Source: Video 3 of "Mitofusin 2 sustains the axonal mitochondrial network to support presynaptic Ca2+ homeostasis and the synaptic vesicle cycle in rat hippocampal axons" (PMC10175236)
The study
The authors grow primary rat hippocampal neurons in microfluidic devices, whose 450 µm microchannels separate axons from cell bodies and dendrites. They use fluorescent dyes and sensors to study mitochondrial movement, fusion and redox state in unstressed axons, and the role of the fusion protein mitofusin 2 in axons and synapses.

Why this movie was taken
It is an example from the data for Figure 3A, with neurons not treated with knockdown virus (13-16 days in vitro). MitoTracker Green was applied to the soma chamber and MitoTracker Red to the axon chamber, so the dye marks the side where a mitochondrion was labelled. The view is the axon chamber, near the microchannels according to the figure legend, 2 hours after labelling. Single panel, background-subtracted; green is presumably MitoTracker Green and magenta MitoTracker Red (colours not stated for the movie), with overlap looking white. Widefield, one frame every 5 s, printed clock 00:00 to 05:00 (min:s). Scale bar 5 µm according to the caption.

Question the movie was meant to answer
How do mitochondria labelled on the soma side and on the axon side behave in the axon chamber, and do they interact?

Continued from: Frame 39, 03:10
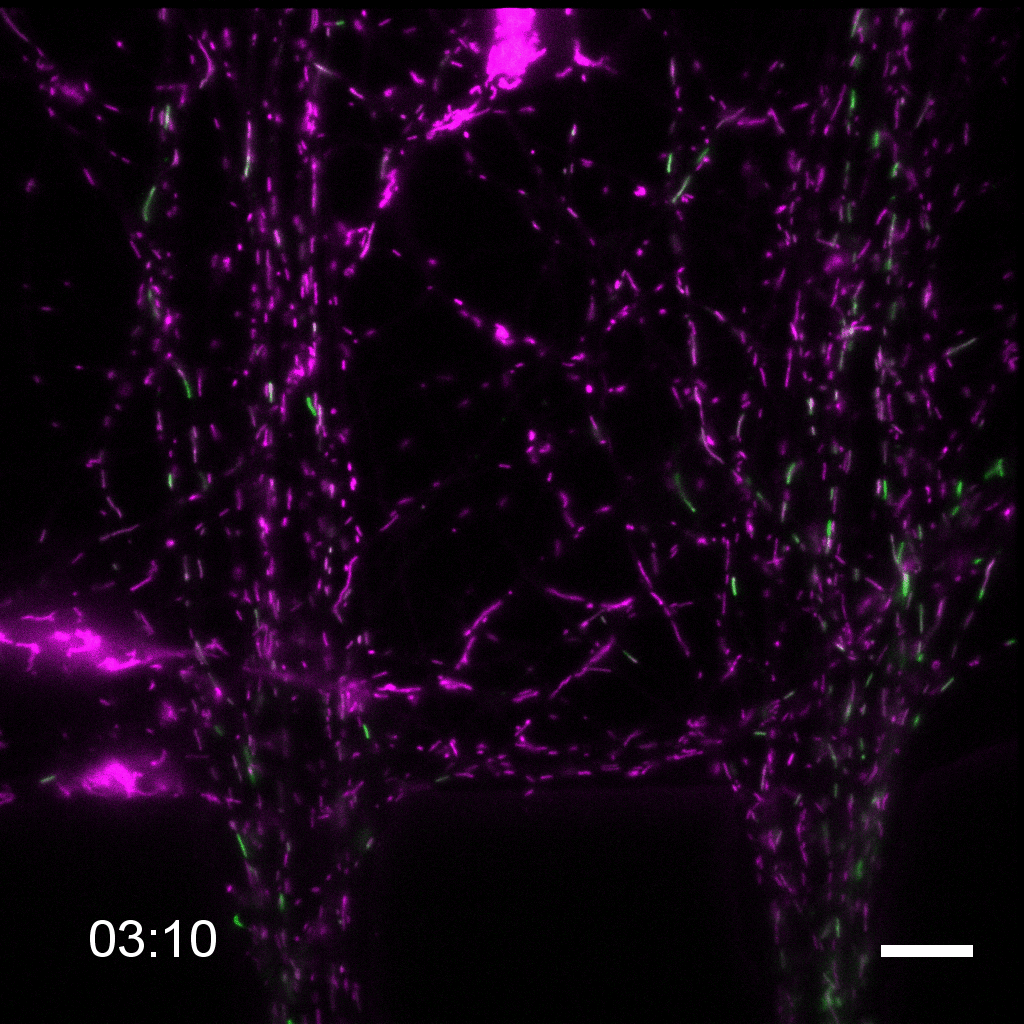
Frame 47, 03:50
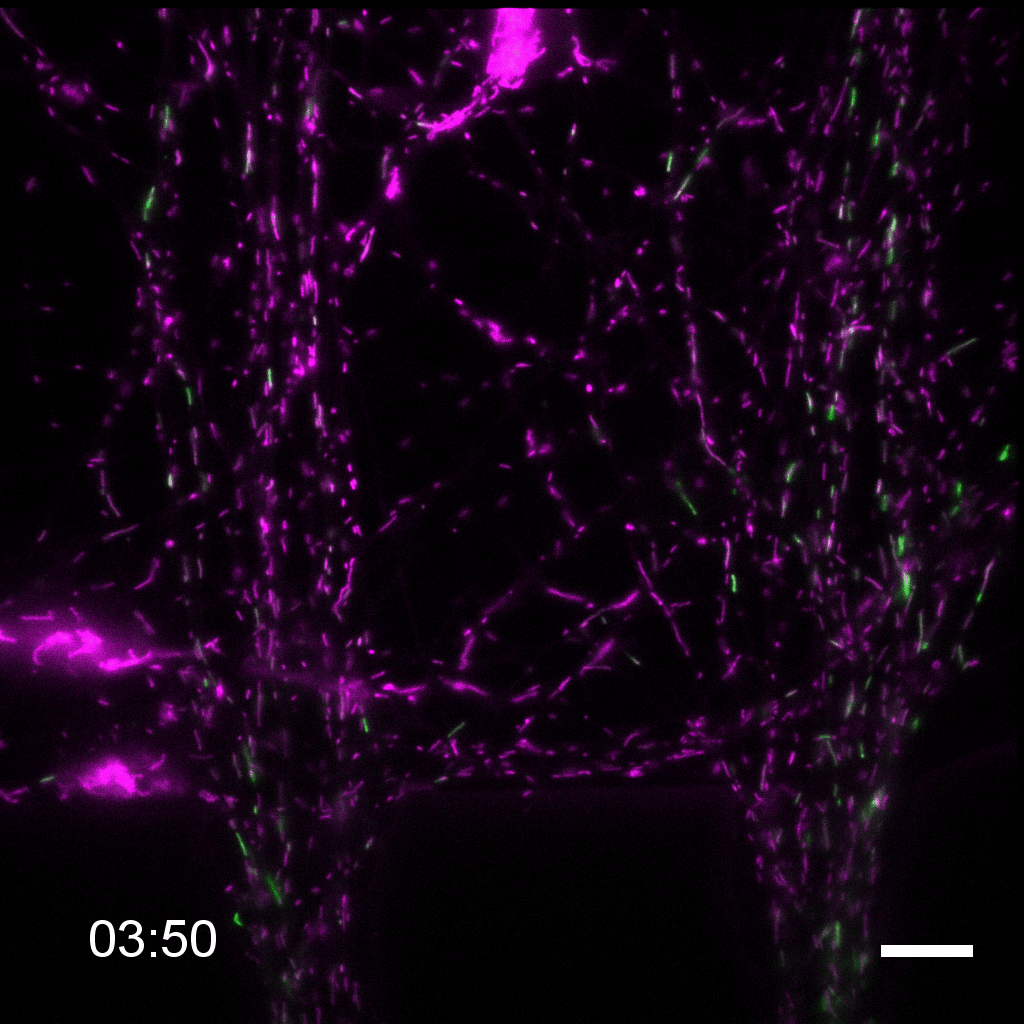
The left-bundle axons sustain outward delivery while new soma-labelled mitochondria arrive from the microchannel. The MitoTracker Green carrier that had reached a resident's end leaves it behind and covers about 16 µm in 40 s, near 0.4 µm/s with little pausing, probably on kinesin. It looks pale over a resident cluster at 03:15, then distinctly MitoTracker Green beyond it, so the mixed signal was transient overlap or very brief contact, without lasting dye uptake. The residents hold position. By 03:50 it overlaps another resident, which again proves nothing. Within the left channel, another MitoTracker Green mitochondrion advances outward about 7 µm, near 0.18 µm/s.

A single two-dye rod crosses this bundle and travels about 6 µm along a side branch beyond it, pausing briefly, with its balance of the two dyes unchanged. It is therefore probably one double-labelled organelle, and such mitochondria can be mobile.

In contrast, the tiny carrier on the thin branch stays put on its MitoTracker Red resident. Its MitoTracker Green remains a compact spot and does not spread along the longer resident over 40 s, which fits docking or persistent overlap better than free mixing of contents, though the dye may spread slowly even after fusion.

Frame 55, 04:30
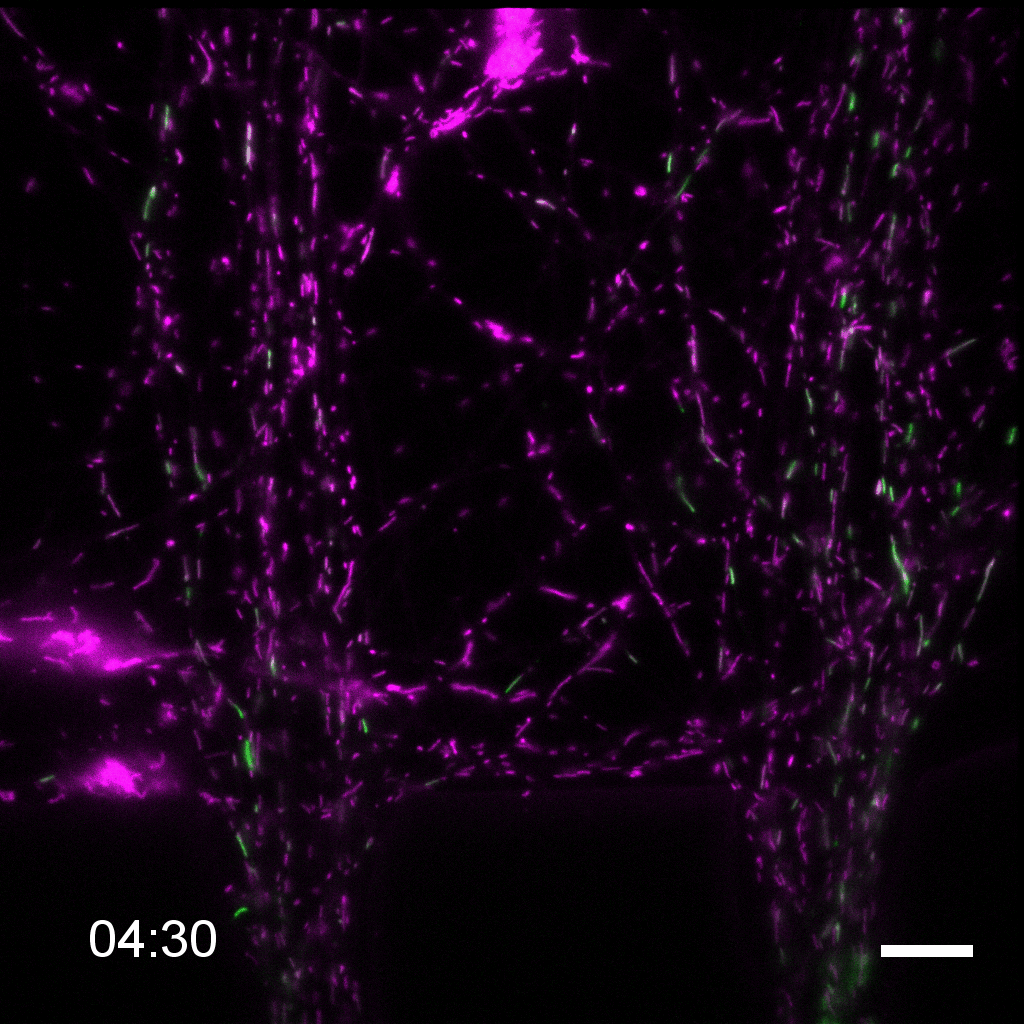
The left-bundle axons complete deliveries from the soma side while one soma-labelled mitochondrion turns back. The MitoTracker Green mitochondrion inside the channel covers another 7 µm near 0.18 µm/s, emerges into the axon chamber and comes to lie over one docked near the mouth; a second, faster carrier also comes out.

The aligned pair in this bundle now comes apart. By about 04:00 a gap opens between the MitoTracker Green rod and the MitoTracker Red resident it had lain over since about 02:00. The rod then runs about 4 µm toward the channel by 04:30, probably on dynein, passing over another resident. It leaves with no more MitoTracker Red than before contact, so even this long association ended without detectable lasting exchange.

In the right bundle, another soma-labelled carrier runs about 6 µm outward by 04:15, near 0.25 µm/s, crosses a docked two-dye mitochondrion around 04:05, then stalls just beyond, still clearly MitoTracker Green. Nearby, two MitoTracker Green bodies come to form one curved line; fusion and alignment look alike when both carry the same dye.

The mobile two-dye rod beyond the left bundle runs on until about 04:10-04:15, then stops, about 19 µm from where it entered view at 02:50 with both signals together. It is probably one double-labelled organelle, perhaps a product of earlier fusion, although dye transfer remains possible.

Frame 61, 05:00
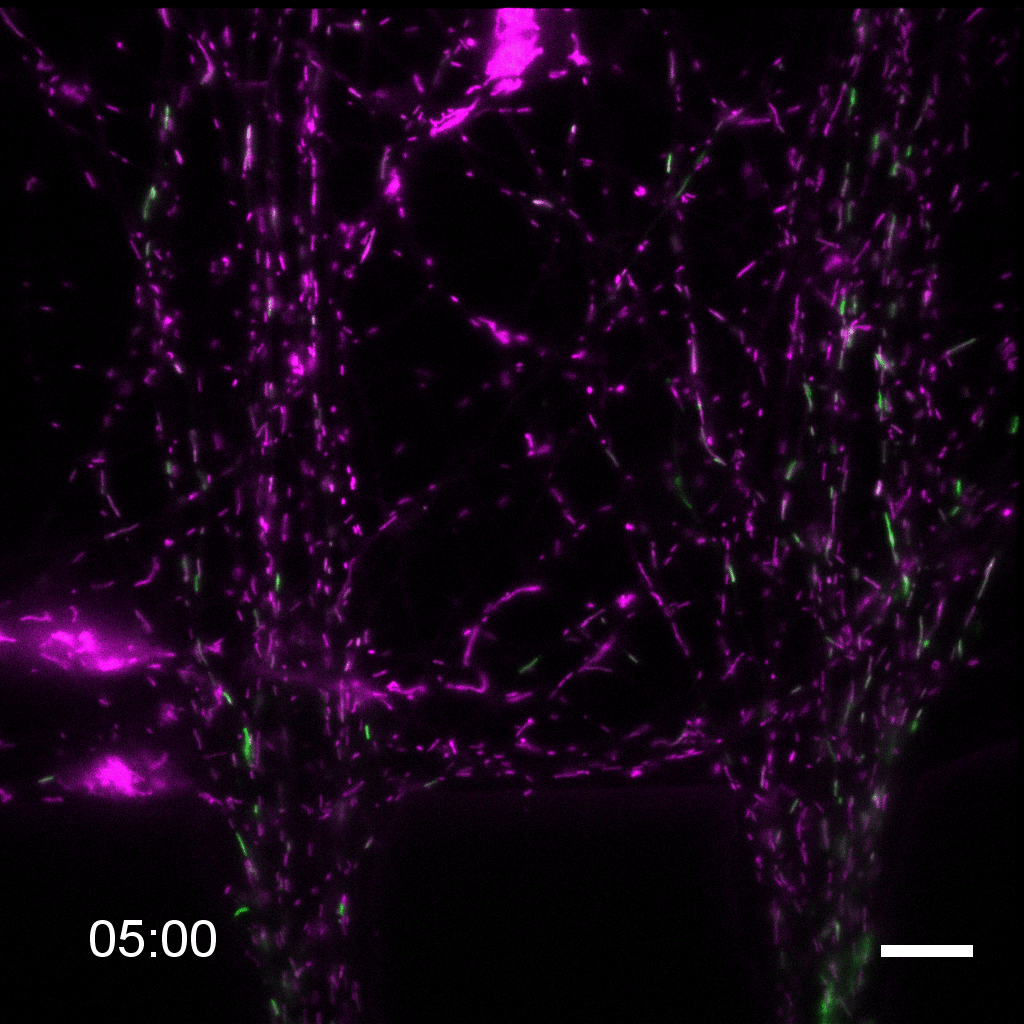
The axons still carry soma-labelled mitochondria both ways, mostly outward, and mitochondria that looked joined come apart. In the right bundle, the curved MitoTracker Green line resolves by 05:00 into a rod, shifted about 1.5 µm outward, and a body left behind. Lasting fusion is therefore unlikely; alignment, or brief fusion then fission, remain possible. Nearby, a MitoTracker Green carrier advances about 5 µm beyond a docked two-dye mitochondrion, which stays put.

In the left bundle, the MitoTracker Green rod that parted from its resident runs another 5.5 µm toward the channel, crossing further residents, while another MitoTracker Green carrier moves outward close by. Still inside the left channel, new MitoTracker Green mitochondria come into view by 04:55 and move outward, so supply continues.

Between the bundles, MitoTracker Red-labelled mitochondria shift and align into a long continuous arc by about 04:45, which persists. Fusion or end-to-end alignment would look alike, and the process may be non-neuronal.

Over five minutes, about four in five MitoTracker Red mitochondria hold their place from one minute to the next, against about half of the MitoTracker Green ones. Nearly all the soma-labelled runs that can be followed go outward, whereas moving MitoTracker Red mitochondria tend toward the channels. Double-labelled mitochondria are compatible with fusion, but no encounter here demonstrates lasting content exchange.

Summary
The axons keep most mitochondria docked, where they probably supply ATP and buffer calcium locally, while a minority move. About four in five MitoTracker Red mitochondria hold position from one minute to the next, against about half of those carrying MitoTracker Green.

Direction follows origin. Soma-labelled mitochondria run almost entirely outward from 00:00 on, in runs and pauses, mostly near 0.2-0.4 µm/s and probably on kinesin. One emerges from the left channel near 02:20-02:25 and leaves the field at 04:05; two more emerge by 04:30. Moving MitoTracker Red mitochondria tend the other way: in the right bundle, probably a single thin one drifts toward the channels for most of the movie, near 0.12 µm/s. A few soma-labelled ones also head back (00:15-01:35, 04:00-05:00), probably on dynein. These figures use the captioned bar; mitochondrial width suggests true distances and speeds are about twice as large, which would match published axonal speeds [PMC4865487].

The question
Partly. Soma-labelled mitochondria arrive through the channels and move outward, some pausing or docking, while most axon-labelled ones stay put. Two-dye mitochondria exist from the start and can move: one rod travels about 19 µm (02:50-04:15) with both signals together, so it is probably one double-labelled organelle.

The two pools meet often. Most meetings last seconds and the carrier emerges beyond a resident that stays. Three longer left-bundle meetings, of about 50 s (to 01:10), a minute (01:30-02:30) and nearly two minutes (02:00-04:00), also ended with the carrier leaving, with no clear lasting gain of MitoTracker Red. One tiny carrier stays on its resident from 03:10 to the end, but its MitoTracker Green never spreads along it. This favours passing, contact or docking; brief fusion with little dye transfer is not excluded. Two-dye mitochondria fit earlier fusion or dye transfer. No complete fusion event is demonstrated, and widefield at 5 s intervals cannot show whether partners share an axon.

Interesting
1. A soma-labelled mitochondrion lies in line with a resident for nearly two minutes, then leaves toward the soma side without its dye (left bundle, 02:00-05:00). Tethering or overlap could explain this. The separation is fairly certain; shared axon is not. Test: photoactivate matrix GFP in one partner, with and without mitofusin 2 knockdown, and ask whether it crosses before they part.

2. Right-bundle carriers stall close together (02:05), then seem to move as one before appearing as two (02:35). Shared stopping sites, such as boutons or calcium-rich spots, could cause this; chance is possible. Confidence is low. Test: image a presynaptic marker, axonal calcium and mitochondria together, and map pauses before and after blocking activity.

3. MitoTracker Red mitochondria between the bundles rearrange into a long arc by 04:45, lasting to 05:00. Rearrangement is fairly certain; the cell type is not. If glial, these mitochondria could confound axonal counts. Test: stain for tau and GFAP after imaging, and photoactivate matrix GFP to test continuity.

